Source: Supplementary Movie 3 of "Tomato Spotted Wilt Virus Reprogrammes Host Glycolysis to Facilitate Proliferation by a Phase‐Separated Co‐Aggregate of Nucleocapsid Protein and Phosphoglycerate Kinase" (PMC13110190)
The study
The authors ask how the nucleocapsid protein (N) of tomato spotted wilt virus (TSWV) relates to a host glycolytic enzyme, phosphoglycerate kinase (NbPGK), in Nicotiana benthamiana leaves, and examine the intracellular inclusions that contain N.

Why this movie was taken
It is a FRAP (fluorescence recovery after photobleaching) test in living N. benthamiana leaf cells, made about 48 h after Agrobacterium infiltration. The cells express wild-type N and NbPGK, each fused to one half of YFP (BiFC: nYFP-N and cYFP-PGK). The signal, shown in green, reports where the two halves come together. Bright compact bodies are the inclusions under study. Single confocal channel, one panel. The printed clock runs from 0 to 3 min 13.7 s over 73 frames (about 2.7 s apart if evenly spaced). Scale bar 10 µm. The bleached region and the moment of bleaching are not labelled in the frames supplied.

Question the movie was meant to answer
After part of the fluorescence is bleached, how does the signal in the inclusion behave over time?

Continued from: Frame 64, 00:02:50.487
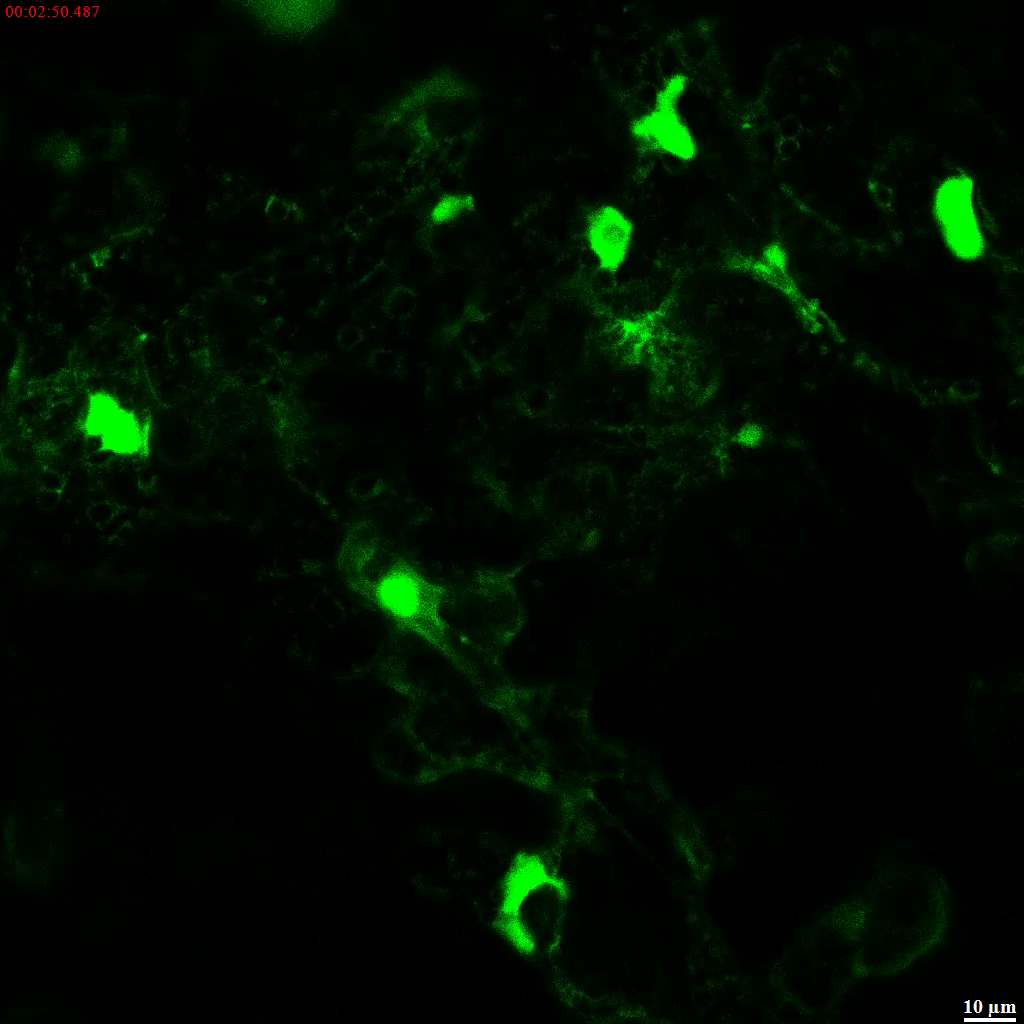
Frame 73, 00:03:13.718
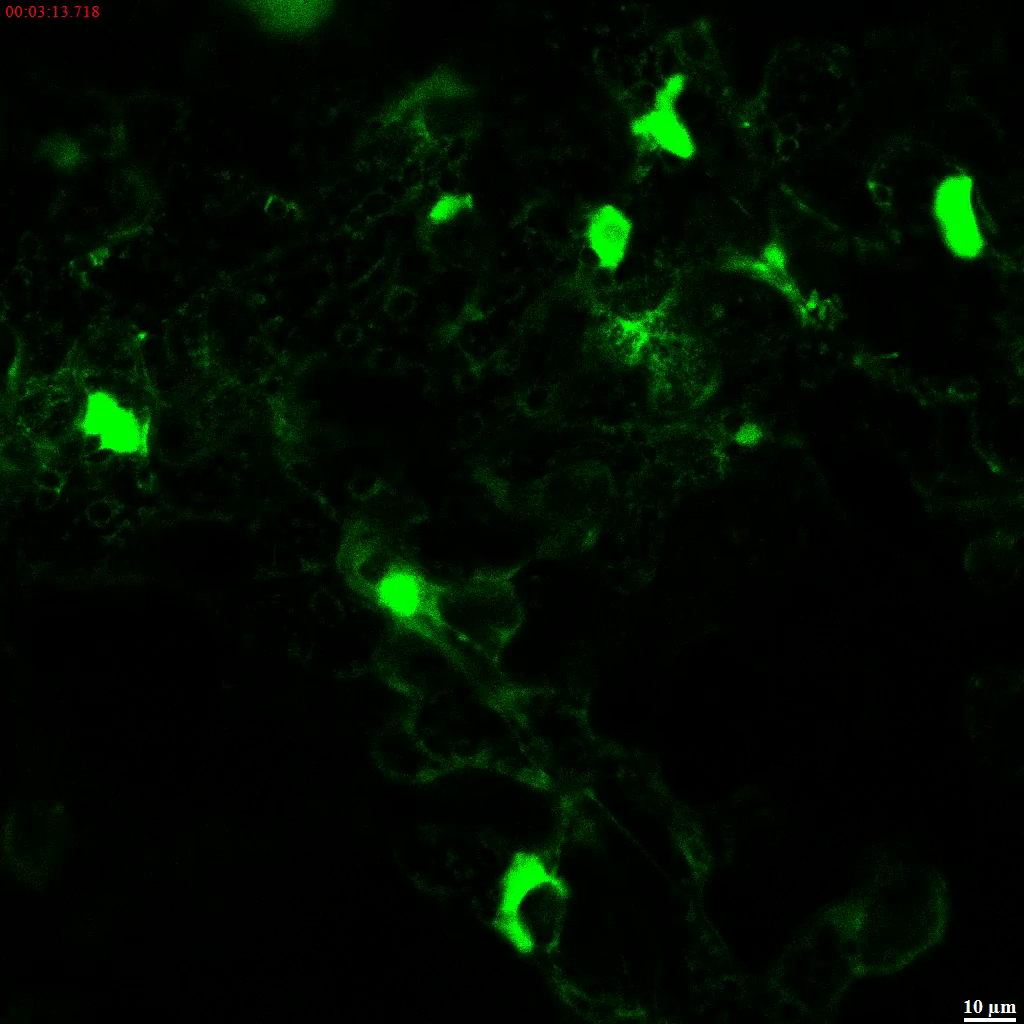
The N-PGK inclusion keeps exchanging its complexes, and about 3 min after bleaching its dim zone is only a faint patch whose round edge is hard to trace. About three quarters of the visible loss has returned with no plateau yet, so a substantial share of the complexes is probably mobile but takes minutes to exchange across a few micrometres. That fits a very viscous condensate or a gel-like N network with slow unbinding. The figure is an upper estimate because the pre-bleach body was saturated. The cytoplasm and a small unbleached body have also brightened since about 2 min, so a focus change probably steepens this last part; yet the zone rises far more than the rim around it.

The inclusions keep their outlines, but none touches another, so the movie cannot show whether they would fuse. At the nearby strand, the extended thread bends and draws back over about 10 s, curls into small loops, and ends as a cluster of short, beaded branches. In the last frame a short bright rod appears farther along, beyond the gap, perhaps another N-PGK granule or thread. Cytoplasmic transport therefore still appears active, with no visible delivery of beads into the bleached inclusion.

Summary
These leaf cells concentrate paired N and NbPGK in compact, angular inclusions, with a weaker pool in thin cytoplasm and strands. Bleaching between about 5 and 15 s leaves a round dark zone, about 4.9 µm across, inside one inclusion and also dims one flank of that body by about a third. The zone then refills: roughly 15% of the visible loss is regained by 31 s, a quarter by 1 min 18 s, 35% by 1 min 41 s, half by 2 min 27 s and three quarters by 3 min 14 s. For most of the movie it brightens over its whole width with a sharp edge, which blurs only after about 2 min. Complexes therefore seem to exchange over minutes, probably because N self-association, RNA binding or crowding slows them. Rim, cytoplasm and other depths are all possible sources. Throughout, threads and beads of nearby cytoplasm rearrange within seconds, probably by actomyosin-driven transport. The cells thus still look active, and the slowness seems to belong to the inclusion material.

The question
The inclusion's signal recovers gradually and substantially, but not completely, within about 3 min, with half of the visible loss regained roughly 2 min after bleaching and no plateau. The pre-bleach frame (0 s) and those at 31 s, 1 min 41 s, 2 min 27 s and 3 min 14 s show this. The movie answers partly. The saturated pre-bleach signal makes these fractions upper estimates. Unbleached signal dips and then brightens after about 2 min, so a focus change probably exaggerates late recovery, though the zone gains far more than its rim. The half-time and mobile fraction are therefore not reliable. Slow recovery fits a viscous condensate or an exchanging gel; it does not by itself prove liquid behaviour. Only one inclusion was bleached. In the companion recording of N with an intact YFP, a bleached inclusion also refills gradually and incompletely, so BiFC joining is probably not the main brake.

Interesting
First, the inclusions stay angular while one exchanges its contents. They could be gel-like, or fluid but moulded by neighbouring organelles. None touches another here, so the absence of fusion is uninformative; in a companion recording of the same pair, two inclusions meet and become one compact body within about a minute, which favours a viscous fluid. Half-bleaching, looking for rim depletion, and unsaturated FRAP would test this.

Second, N-PGK-positive threads at a strand tip extend, hook, retract and shed or reveal beads within seconds. This could be granule transport or ER remodelling. The motion is clear; cargo identity is a guess. ER and actin markers, latrunculin B and myosin XI-K inhibition would separate these, and faster z-stacks would show whether beads reach inclusions.

Third, the bleached zone fills almost evenly instead of closing from its edge. Slow unbinding with faster spread between binding sites would do this, but so would supply from above or below, or reversible darkening of YFP. The pattern is clear, the cause uncertain. Bleaching spots of different sizes, with z-stacks, would separate them: recovery time should depend on spot size if diffusion limits it, but hardly if unbinding does.

